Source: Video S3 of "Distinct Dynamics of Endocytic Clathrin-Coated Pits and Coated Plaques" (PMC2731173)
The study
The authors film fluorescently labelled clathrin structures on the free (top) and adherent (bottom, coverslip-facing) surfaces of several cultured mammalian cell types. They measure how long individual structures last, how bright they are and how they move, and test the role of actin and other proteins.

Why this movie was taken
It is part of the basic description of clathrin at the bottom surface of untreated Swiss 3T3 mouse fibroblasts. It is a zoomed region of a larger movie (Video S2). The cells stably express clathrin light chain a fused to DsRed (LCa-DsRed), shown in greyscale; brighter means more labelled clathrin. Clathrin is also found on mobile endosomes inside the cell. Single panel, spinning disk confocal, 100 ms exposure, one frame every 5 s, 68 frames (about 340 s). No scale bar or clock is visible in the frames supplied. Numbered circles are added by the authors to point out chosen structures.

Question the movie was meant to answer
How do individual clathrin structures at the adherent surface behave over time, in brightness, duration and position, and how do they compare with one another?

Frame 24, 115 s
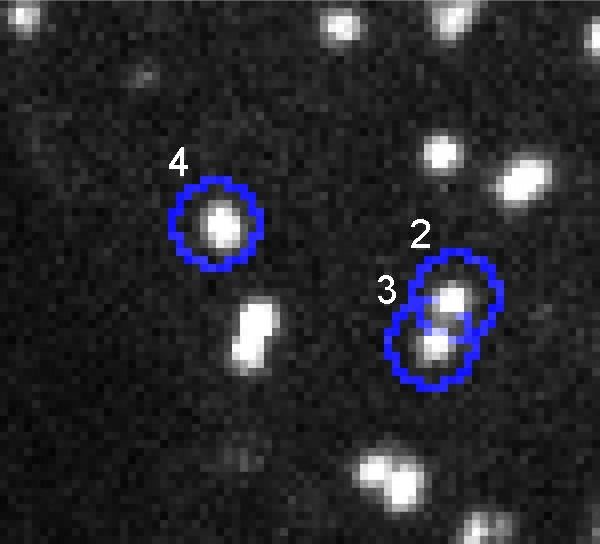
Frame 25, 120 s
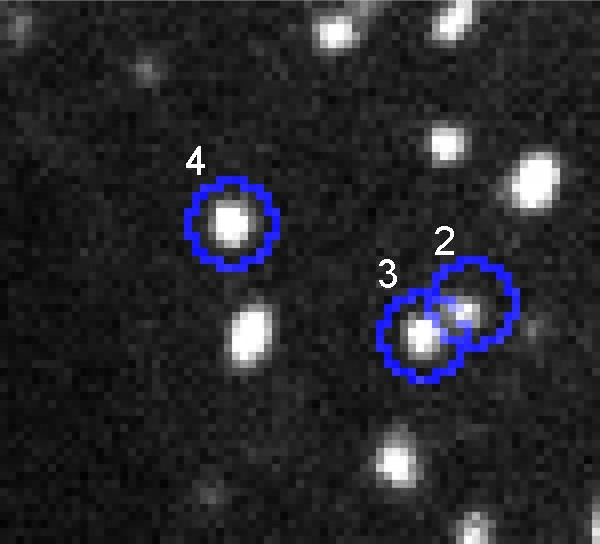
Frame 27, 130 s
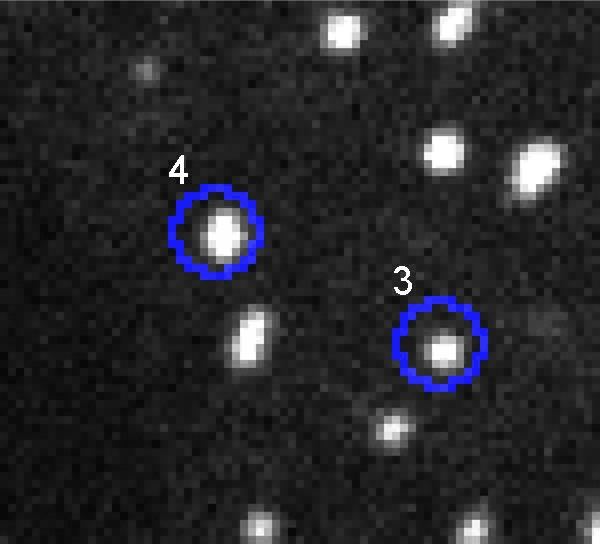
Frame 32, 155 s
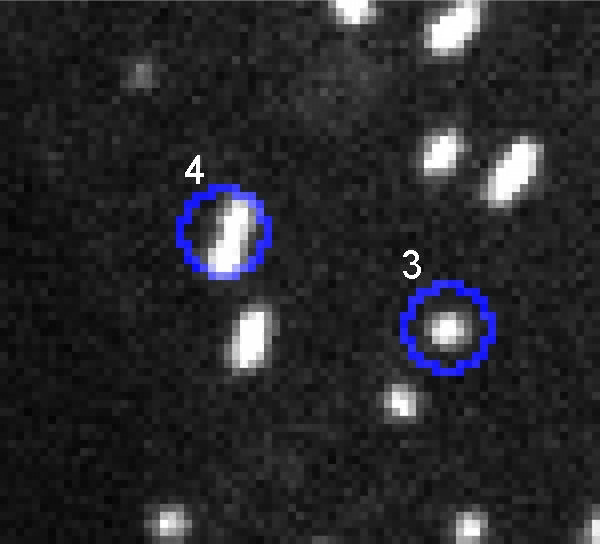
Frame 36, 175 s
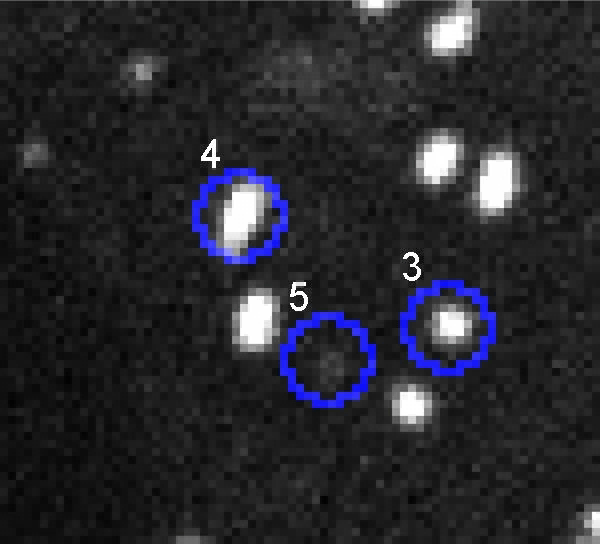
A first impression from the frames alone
A dim clathrin remnant sits nearly unchanged for about 150 s at a collapsed lattice site, then enlarges again. Seen: the bright structure falls to a faint compact spot between 110 and 115 s at essentially the same position. The spot stays at roughly the same low brightness with little drift until about 255 s, far below neighbouring coats. From 265 s it elongates, at 300 s it is a small cluster, and by 325-335 s it is two spots, one distinctly brighter. The notes mention only a faint remnant. Established knowledge: small clathrin assemblies usually grow or abort quickly, so a long steady sub-coat signal is unexpected. Inference: a stalled adaptor/clathrin patch may survive lattice internalisation and later reseed assembly. Alternatives are a docked endosome or an independent stalled coat, and the brief bright signal passing at 305 s may contribute to the late change.

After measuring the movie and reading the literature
A dim clathrin speck where a coat collapsed
In one of 44 abrupt clathrin-coat losses followed for 150 seconds in the parent movie, a dim speck sat at the vanished coat's last position and slowly brightened, but specks of this sort turn up at these busy sites about as often at other times, so a left-behind seed is not shown.

The claim that a collapsed plaque leaves a seed needs three tests. Is a dim signal commoner after collapse than at the same sites at other times? It is not: 2 of 45 against 4.6%. Does a lasting signal predict regrowth? Not shown: 4 of 5 against 10 of 28, p 0.14. Does the spot carry AP-2 and sit in the membrane? This movie cannot say.

What is seen is sound. When an uncircled bright structure vanishes at 115 s in S3, one small spot is fitted near its last position in each of the next 30 frames, at 15 or more standard deviations above empty cell and mostly as sharp as young coats. It is not constant but about doubles, much more slowly than pit 5 or the young plaque 4. Its supposed enlargement from 265 s is mainly a second spot several pixels away, with mobile clathrin objects crossing at the time. Two spots are already mildly preferred at frames 49 and 53, so even 'one object' has a blemish.

S3 is a crop of Video S2, frames 76-143, so the site can be followed further. The second spot later leaves and a new elongated bright coat forms where the first spot was, although neighbours overlap it on the way. An earlier collapse and regrowth nearby moved about five native pixels, so it may belong to a neighbour.

How often does this happen? In S2, only this event stays dim for 150 s, 1 of 44. In S6 before drug the fully dim form occurs in 0 of 13. Continuous signal of any brightness follows 8 of 45 losses, above shifted positions (3.2%) but not clearly above the same sites at other times (10.9%, p 0.11). Those windows overlap, so the p values are rough. Collapse sites are busy places; a link between the old lattice and the new spot is not established.

The plainest account is therefore an ordinary slow coat starting at or beside a busy site as the plaque leaves. The paper itself plots plaques of low brightness living 200 s or more and describes hot spots and stalled nascent plaques, though it does not mention this spot in what I read. Taylor and colleagues already report coats that persist after scission and cluster at hot spots. What is left as new is one well-tracked example. Mechanism, membrane residence and the origin of its first clathrin are untested.

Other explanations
A. True lattice remnant that reseeds a plaque: about 15%. For: 618 units in the first frame after collapse; the site later grows bright. Of sites followed 300 s, 4 of 5 with continuous signal regrew, against 10 of 28 without. Against: Fisher p 0.14; shifted positions regrow in 27% anyway; 2/45 dim is not above shifted (p 0.07) or same-site (p 0.62) chance, and without this event it is 1/44 (p 0.36).
B. Neighbour already present, hidden in the plaque's saturated glare: about 13%. For: the plaque centroid moved 4-5 px before loss; pit 6 beside plaque 4 is a case the authors describe. Against: nothing direct; saturation prevents the test.
C. Docked endosome or intracellular coat: about 5%. For: mobile coats cross here repeatedly. Against: sharp and nearly still for 150 s. Not excluded without AP-2.
D. Noise, focus, bleaching or display artefact: about 2%. Against: 15 sd signal that rises, and no background correlation.

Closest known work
Nearest: PMC3062526 (Taylor, Perrais & Merrifield 2011; opened by keyword): in NIH-3T3 cells about 50% of scission events are non-terminal, the coat persists, one structure can host several events, and events cluster at hot spots. Same: clathrin signal after an internalisation-like loss, and site reuse. Different: scission is measured there and not here; no dim phase of minutes before a new plaque in the passages read.
PMC2731173 (source; opened): hot spots, fluctuating plaques, dim long-lived plaques, stalled nascent plaques after AP-2 depletion. Different: not after a plaque collapse.
PMC5511353 (Leyton-Puig 2017; opened by keyword): HeLa large clathrin structures dissociate into smaller ones or fluctuate. Different: after serum stimulation.
PMC9054013 and PMC7192580: search abstracts only, not opened.
Left as new: one well-tracked example of slow sub-pit growth for about 150 s between two large coats. Nunez et al. 2011 on hot spots is recalled from memory only.

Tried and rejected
Remnant as a class: not supported. It passed the shifted-position null only for continuous signal (8/45) and failed the same-site, other-time null. Remnant predicts regrowth: 4/5 against 10/28, p 0.14, not shown. The second fully dim S2 case (f47) regrew within about 60-75 s, so it does not repeat a 150 s phase. Enlargement of the spot itself at 265-335 s: rejected, a second spot. Repeated cycles at exactly one site, my first reading: weakened, because the tracker moved about 5 native px in the earlier cycle. Focus, bleaching, display: rejected. A first null of random empty positions was replaced. A first S3-to-S2 offset was wrong at frame 1 and fixed at 75 by trimmed matching.

